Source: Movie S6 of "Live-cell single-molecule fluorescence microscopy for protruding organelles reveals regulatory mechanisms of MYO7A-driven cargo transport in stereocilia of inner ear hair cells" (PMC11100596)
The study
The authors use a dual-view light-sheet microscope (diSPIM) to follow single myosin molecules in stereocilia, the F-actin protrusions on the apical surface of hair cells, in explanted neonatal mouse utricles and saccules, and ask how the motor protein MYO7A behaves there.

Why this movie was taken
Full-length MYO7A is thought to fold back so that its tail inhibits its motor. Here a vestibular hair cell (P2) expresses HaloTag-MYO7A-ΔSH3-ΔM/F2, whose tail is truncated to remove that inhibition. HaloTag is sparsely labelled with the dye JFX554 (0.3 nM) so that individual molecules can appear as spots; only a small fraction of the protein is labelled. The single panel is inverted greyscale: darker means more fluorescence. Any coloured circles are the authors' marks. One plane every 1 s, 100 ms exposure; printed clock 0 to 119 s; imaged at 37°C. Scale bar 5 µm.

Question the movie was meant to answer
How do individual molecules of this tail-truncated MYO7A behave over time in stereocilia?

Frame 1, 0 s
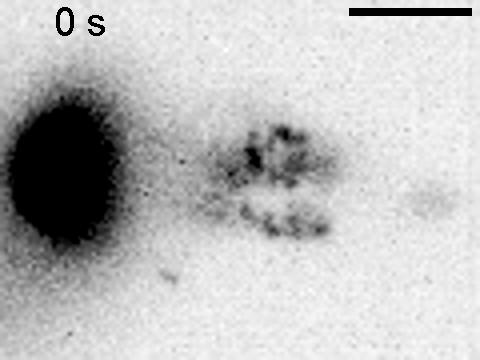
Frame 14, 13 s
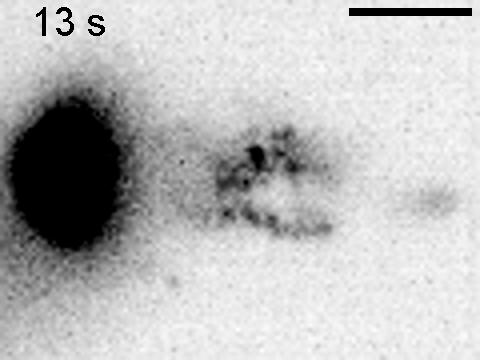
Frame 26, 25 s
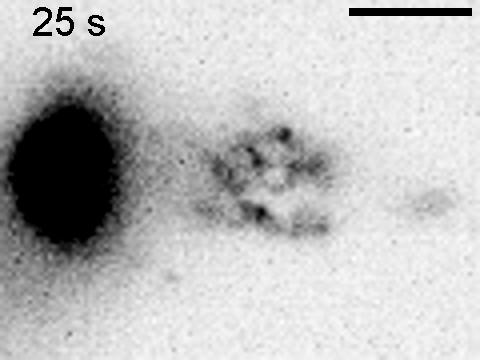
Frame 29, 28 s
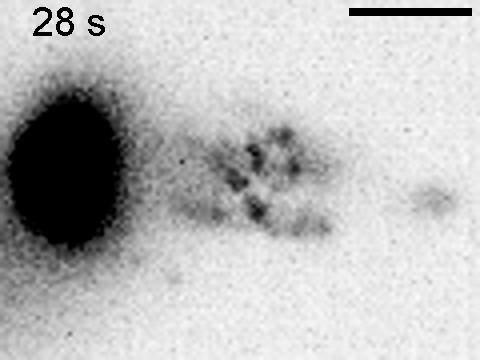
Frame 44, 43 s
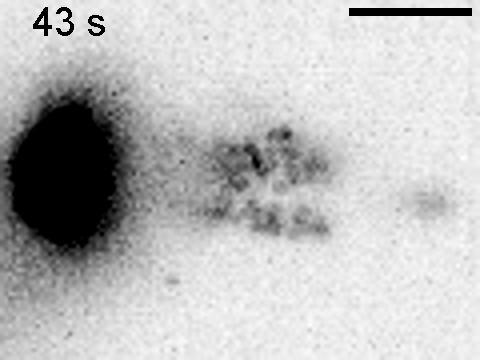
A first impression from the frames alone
A near-single-molecule motor spot stays at one off-bundle site for almost a minute, then is lost within a second. Seen: a faint isolated spot is present in nearly every frame at one place (within a few tenths of a micrometre) and vanishes abruptly after 58 s. Established: one myosin head at cellular ATP cycles off actin far faster than a minute, so long stays normally need two heads, extra binding sites or repeated rebinding. Inference: if this is the undimerized tailless fragment, a stay this long is unexpected. It suggests a trapping site that rebinds molecules, a residual dimer, an additional binding contact or a small aggregate. At 11 nm/s a walker would have moved about 0.6 µm, so it was probably not walking. One-step loss fits one dye bleaching.

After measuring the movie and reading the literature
A motor fragment stays put for 50 seconds
Beside one hair cell, a single faint dot of a labelled motor fragment stayed in one place for about 50 seconds and then vanished within about two seconds, which is how the source paper says this unpaired fragment behaves in the hair bundle.

The tests that would settle the cause cannot be run here: motor-dead protein, tag alone in the same protrusion, and a filament marker. One control I could run came out against my first version. In the tag-alone movie no isolated spot held one level for 40 s (0 events, 1 movie), so I no longer claim the tag alone does the same. File numbers misled me; the tag-alone cell of Fig. 1f is media-4.

What is seen, once, in one cell: a diffraction-sized spot beside the cell keeps one brightness from about 8 to 58 s, never falls below half, and is gone at 59 s. It moves about 0.1 µm, partly with the cell, so it was not walking. The first 8-10 s are brighter, wider and displaced, so another molecule was there. Other molecules flash for single frames along the same oblique line, which suggests a thin protrusion holding one fixed molecule while others pass (inference). Loss by bleaching, dark state or release cannot be separated.

The movie's label also needs correcting. Its first frame is the image in Fig. 2f, oblique spot included, headed 'No AP20187 treatment'. The ΔSH3-ΔM/F2 cell of Fig. 3d matches another folder. This is therefore the HMM fragment without its dimeriser, shown because it does not walk. The paper says these molecules remain at the same position, though its kymogram follows the bundle, not this spot.

Does it repeat? By the same rules, isolated one-level stays of 40 s or more ending abruptly occur in 5 of 6 other movies, 7 events: 2 in HaloTag-actin, 1 in ΔSH3-ΔM/F2, 4 in three movies of unidentified construct. The rules were set knowing this spot, and two of the seven (media-2) are not clean single molecules.

Is 50 s surprising? For immobile dye, no: its half-life is 61 frames in the published version. Among bound molecules it is fairly long, since live HaloTag-actin has a half-life of 13.9 frames. For one head on one bond it would be unlikely (established knowledge), so rebinding, a second contact, a dark partner or sticking remain. Sticking is weakened but alive: Fig. 1f marks stuck HaloTag, one for roughly 35 s by my reading of its scale bar, and the longest linked track in that movie is 39 s.

Nearest known is the source paper itself. What is left as new is only the place, one off-bundle spot. I score it as real and largely covered by the paper.

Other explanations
1. Head bound to, or rapidly rebinding, F-actin (about 45% as holding mechanism). For: many static HMM molecules in the bundle (Fig. 2f); tag alone gave 0 events of 40 s or more. Against: one bond lasting 50 s is unlikely for a cycling head (established knowledge, no MYO7A value retrieved), so rebinding or a second contact would be needed.

2. Non-specific sticking of the tag, or damaged protein (about 30%). For: Fig. 1f marks stuck HaloTag molecules, one lasting roughly 35 s by its scale bar (my estimate). Against: 0 of 1 tag-alone movies had a 40 s event, longest track 39 s; but one 180 s movie cannot exclude it.

3. Residual dimer with a dark partner, or small aggregate (about 15%). Only a fraction is labelled. Against: 2.9 nm/s, partly drift, versus 101 nm/s for dimers.

4. Serial visitors from 8 to 58 s (about 10%). Against: no frame below half level, one position. True for 0-10 s and after 59 s.

5. Hot pixel, drift or focus (under 2%). Against: 427 nm wide, jitters, vanishes while neighbours stay.

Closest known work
Nearest: PMC11100596 (source, opened): same cell, same static behaviour of undimerised HMM, in the bundle. Left as new: only the site, one off-bundle spot in one cell.

PMC12402077 (published version, opened): Fig. 2g again reports untreated HMM staying in place, with occasional stepwise relocation; half-lives 0.46 frames (HaloTag), 13.9 (live actin), 107 (fixed actin), 61 (dye). I found no HMM dwell half-life in the passages read.

PMC7835385 (opened at keyword passages): Drosophila myosin-7a is monomeric unless M7BP binds its tail, dimerising it and tethering actin; HMM lacks that tail.

PMC7948958 (MYO15 ATPase; search abstract only): kinetics of another hair cell myosin, no dwell in cells.

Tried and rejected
Withdrawn from my first version: 'HaloTag alone does the same'. I had taken media-2 for the tag-alone movie from its file number. Figure matching shows media-4 is that cell, and it has 0 events at 40 s. The traces called HaloTag and actin in a check (media-2, media-1) are of constructs I could not identify.

Limits of the a check test: its rules were set knowing this spot, movies differ in length, labelling and display scale, and only the media-2 region was viewed again. Its 240 s spot varies with visitors and a weak spot is back at frame 248; its 191 s event follows an earlier step. A check returned nothing and was rerun as 41-42.

Serial visitors for the whole 59 s: rejected for 8-58 s only.

Walking at 10 nm/s: rejected.

Linked-track dwell counts: not used to rank constructs; the linker missed this spot at the 40 s cut-off, and the 97 s track at 321,228 fades gradually in a crowd.

MYO7A kinetics: searched, not found.

